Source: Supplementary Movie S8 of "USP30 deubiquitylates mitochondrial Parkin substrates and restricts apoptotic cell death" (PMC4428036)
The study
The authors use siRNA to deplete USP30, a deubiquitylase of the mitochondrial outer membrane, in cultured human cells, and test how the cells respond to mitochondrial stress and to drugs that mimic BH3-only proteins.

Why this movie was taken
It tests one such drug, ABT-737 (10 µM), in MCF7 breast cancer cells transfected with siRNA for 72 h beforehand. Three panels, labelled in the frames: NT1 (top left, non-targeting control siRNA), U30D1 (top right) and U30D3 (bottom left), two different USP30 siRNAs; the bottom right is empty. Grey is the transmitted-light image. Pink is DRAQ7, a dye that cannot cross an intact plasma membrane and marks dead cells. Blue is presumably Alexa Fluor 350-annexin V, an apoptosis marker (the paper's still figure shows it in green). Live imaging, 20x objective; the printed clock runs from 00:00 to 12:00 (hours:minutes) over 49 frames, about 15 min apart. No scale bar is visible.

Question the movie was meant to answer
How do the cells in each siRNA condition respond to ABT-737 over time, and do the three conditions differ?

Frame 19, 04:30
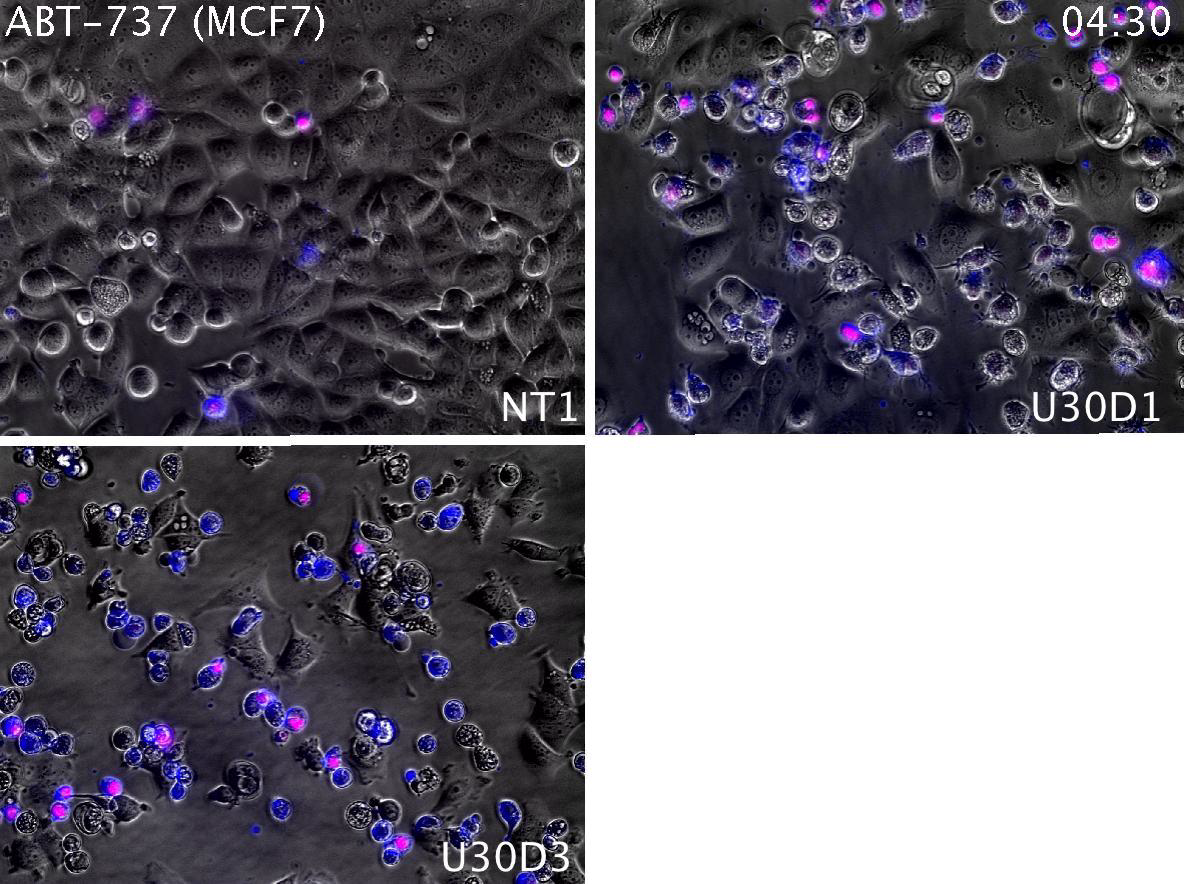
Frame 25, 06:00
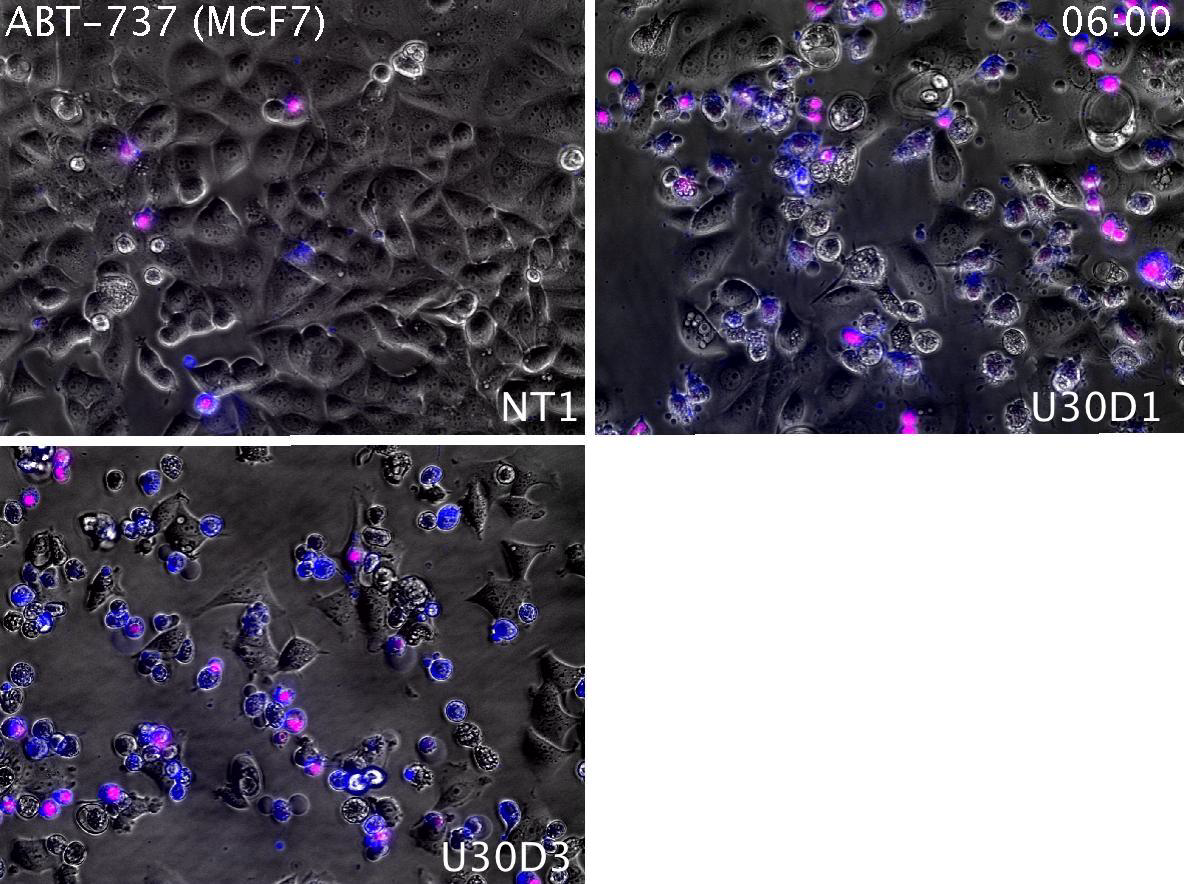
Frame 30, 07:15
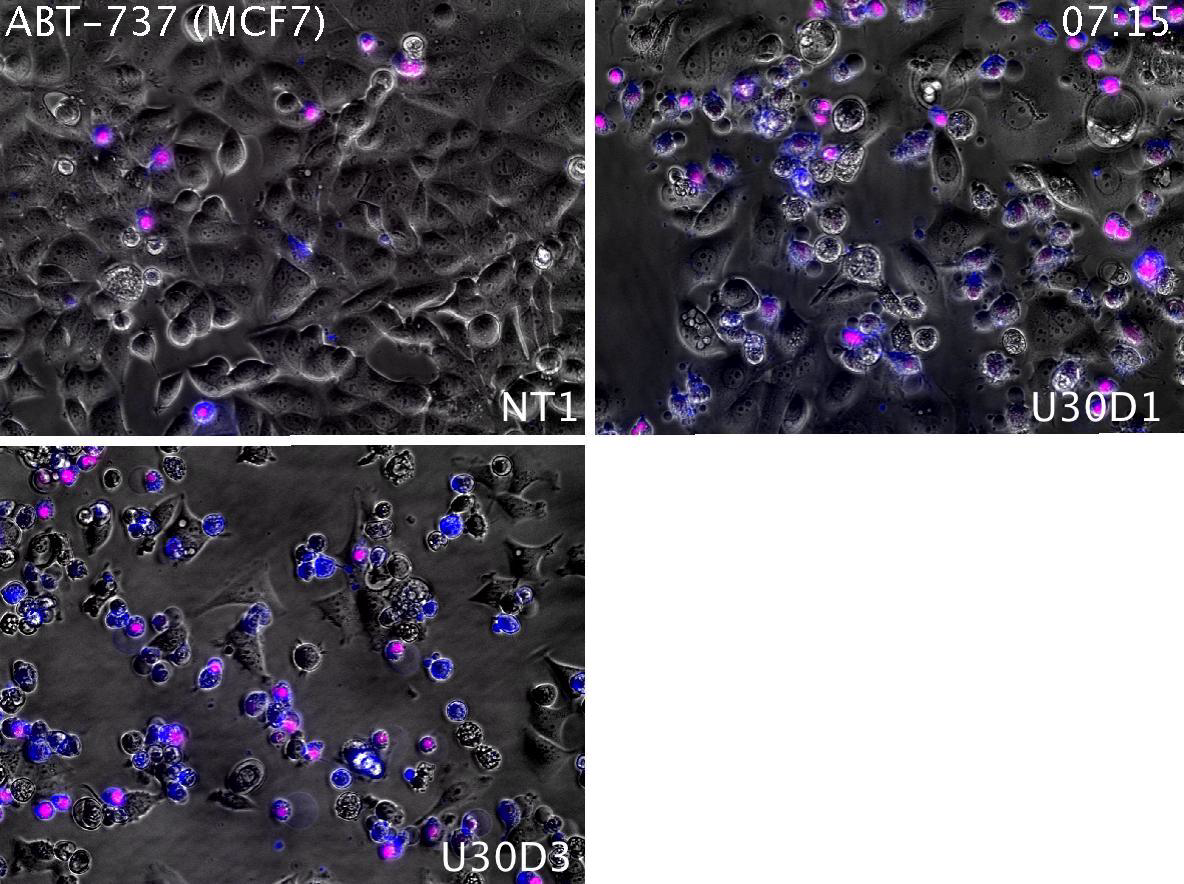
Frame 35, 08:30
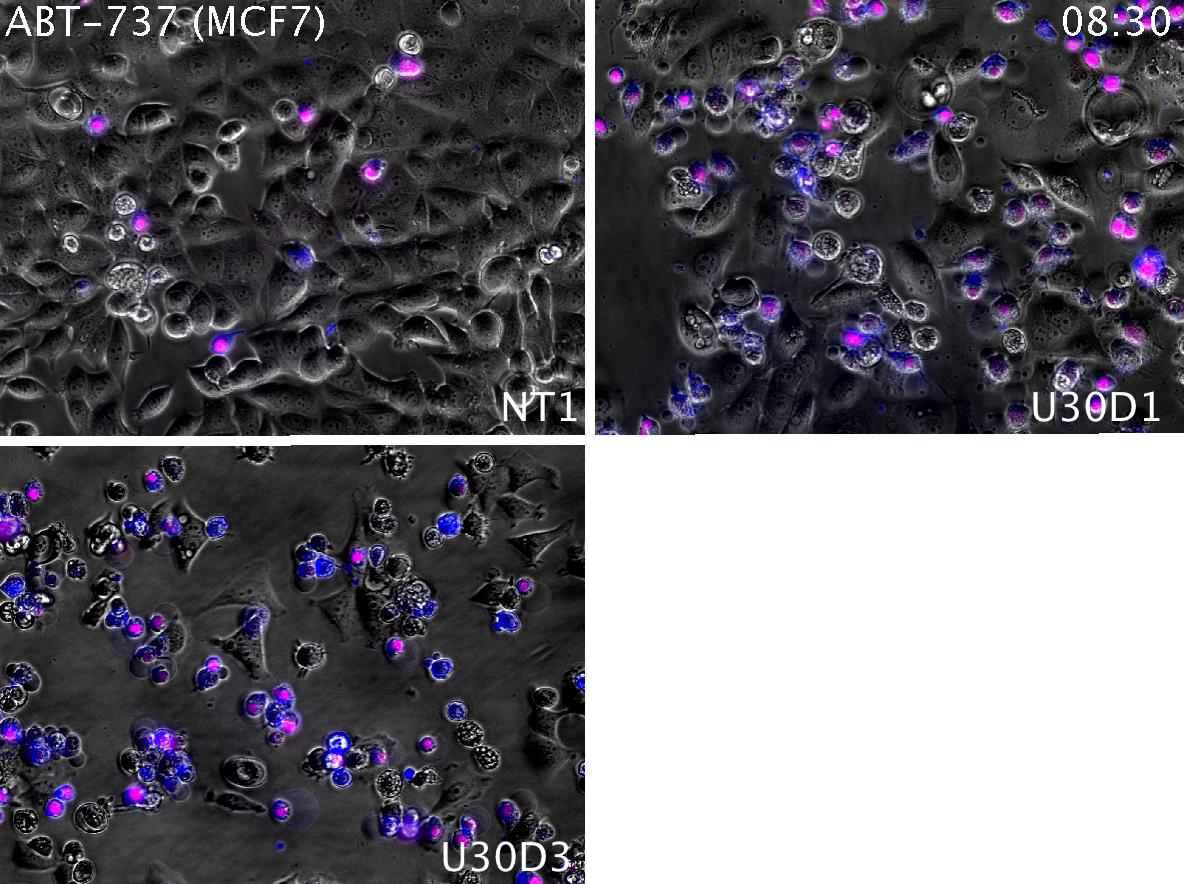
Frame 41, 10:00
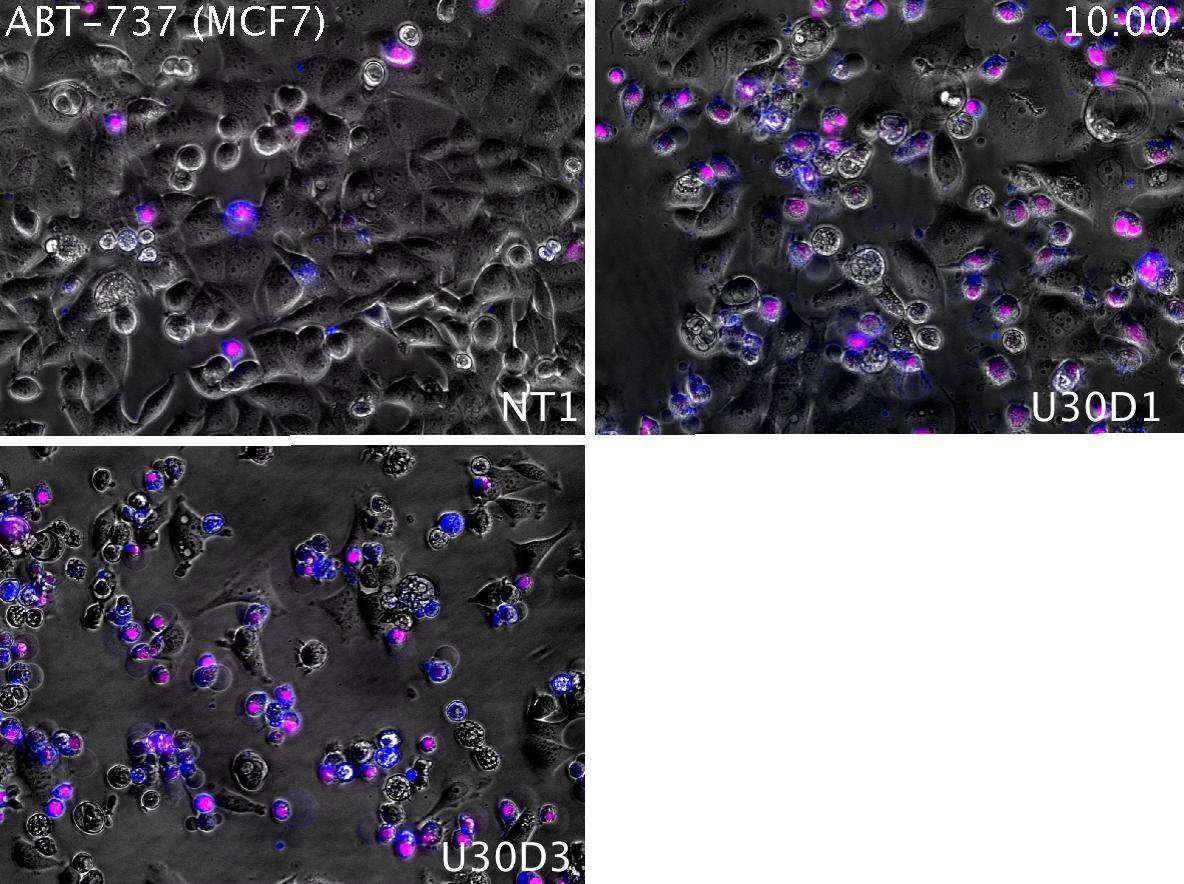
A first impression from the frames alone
Pale balloons appear before DRAQ7 and then persist for hours after the dye enters. Seen: in U30D3 a pale blister lies beside an annexin V-positive sphere from about 04:00, DRAQ7 appears in that body from about 05:00, and thin, round balloons remain around many DRAQ7-positive bodies through 12:00. The balloons show little annexin V. A fully torn membrane should not hold a smooth spherical balloon. Inference: the membrane may pass small molecules such as DRAQ7 but retain macromolecules, so it swells without final rupture. In other cells, loss of NINJ1 is known to leave dying cells ballooned and unruptured, so weak NINJ1 action in these MCF7 cells is one testable idea.

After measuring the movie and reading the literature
Dying cells keep smooth balloons after dye entry
About half of the dying USP30-depleted (U30D3) breast cancer cells that could be followed grew a smooth membrane balloon before a dead-cell dye entered, and most of those balloons were still visible two hours later; whether the shell holds back large molecules was not tested.

First, what is untested. Whether the balloon membrane holds back macromolecules needs sized dextrans, LDH or a cytosolic protein in the same MCF7 cells. None is in these files, and NINJ1 was never measured. The mechanism cannot be judged here.

What is seen is solid. In U30D3, about 15 of 28 cells followed back to dye entry show a balloon before DRAQ7, and about 9 of 14 with two hours of follow-up still show a shell (by eye, unblinded). In the clearest cell two blisters appear at 05:30, DRAQ7 begins at about 06:15, and one large shell remains to 12:00. A second cell swells from 09:00, takes dye from about 09:45 and keeps its shell. In a third the balloon collapses after dye entry, and in U30D1 a bleb grows while dye is already rising. The balloons are eccentric, paired, growing and collapsible, so they are not optical rings. Two of five traced cells have weak annexin V signal in the shell, so 'little annexin V' is broadly fair but not universal. MCF7 control siRNA shows 0 of 8 shells, with too few deaths to compare.

The evidence about leakiness is divided. Growth stops at dye entry in one cell and within an hour in another, as expected if protein escapes; but the latter, and the U30D1 bleb, grew after dye began to enter, as expected if protein is retained for a time. Phase contrast fades, but dilution alone could do this; I withdraw it as evidence. In RPE1 cells of movie S6, YFP-Parkin falls after DRAQ7 in 9 of 9 isolated tracks to a median 0.37 of its former level, with some left. Focus and swelling confound that, and an earlier population measure showed no fall in two of four panels. I lean towards a leaky shell with slow, incomplete protein loss, at about 60%.

U2-OS cells in movie S7 form the same shells in abundance, so this is not MCF7-specific or clearly USP30-dependent. Ordinary secondary necrosis is the best explanation. The figures opened that show this experiment or its RPE1 counterpart and the passages read report dye and annexin V counts, not balloons. Size-graded leak in secondary necrosis is already published (PMC8720079), as is separation of dye entry from LDH release by NINJ1 (PMC10657445). What remains is a per-cell timing description in another cell and drug: ordinary, useful, and of low novelty.

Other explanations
1. Transient or partial size barrier in the permeable membrane (first reader), without naming NINJ1: about 30%. For: continued swelling after first dye in A and F; YFP residue in S6; published size-graded entry in secondary necrosis. Against: growth arrest in D; YFP fall 9 of 9; E collapses. Not testable without dextrans or LDH.
2. Weak NINJ1 as the cause: about 7%. NINJ1-null MEFs in secondary necrosis lose less LDH yet take up Sytox Green, which fits, but nothing in this paper measures NINJ1, and shells also occur in U2-OS.
3. Sealed apoptotic bodies stuck to a permeable corpse: about 10% overall, likely for some U30D1 blebs (F). DRAQ7 marks DNA, so its absence in a balloon is uninformative (established knowledge).
4. Phase halo or defocus: under 3%; the balloons are eccentric, paired, grow, and one collapses.
5. USP30-specific: under 5%; some U2-OS NT1 cells show shells. MCF7 NT1 is 0 of 8, too few dead cells to compare and formally against generality to control MCF7.

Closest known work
Nearest: PMC8720079 (opened). Anti-Fas L929 secondary necrosis: dextran entry falls with size, pores of variable size; half of SYTOX Blue-positive cells admit molecules up to about 115-125 kDa with GSDME and 53-87 kDa without; most stay negative for 2000 kDa. Same: dye entry with partial exclusion of large molecules. Different: flow cytometry, other cell and trigger, no individual balloon tracked in the passages read.
PMC10657445 (opened, passages): NINJ1 loss in MEFs cuts LDH release but not Sytox Green in secondary necrosis. No MCF7 in returned passages.
PMC12401683 (opened, passages): ABT-737 plus S63845, NINJ1 and rupture of apoptotic bodies from macrophages.
Abstract only: PMC5216131 (DFNA5), PMC12779560 (SIGLEC12 loss and ballooning in necroptosis), PMC9754625 (glycine and NINJ1).
Left as new: only the per-cell timing and long life of shells in ABT-737-treated MCF7 and U2-OS.

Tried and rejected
Circle fitting drifted and is unused. The first edge tracker failed on D; an outside-in edge replaced it. My earlier reading that contrast loss shows leakage is withdrawn: dilution alone would explain it, and the reference-subtracted value fits neither model. The first S6 annulus measure showed no fall in NT1 and U30D1, a result against leak but contaminated by neighbours; the isolated-track version had 0 usable tracks in NT1 and U30D3, 2 in U30D1, 7 in U30Q6. A single S6 cell gave YFP/background 2.0 to about 1.0. A check empty; a check crashed, so U30D1 was not counted. Eye counts are unblinded. Searches 29, 30 and 37 found no report of these balloons in MCF7, a weak negative.

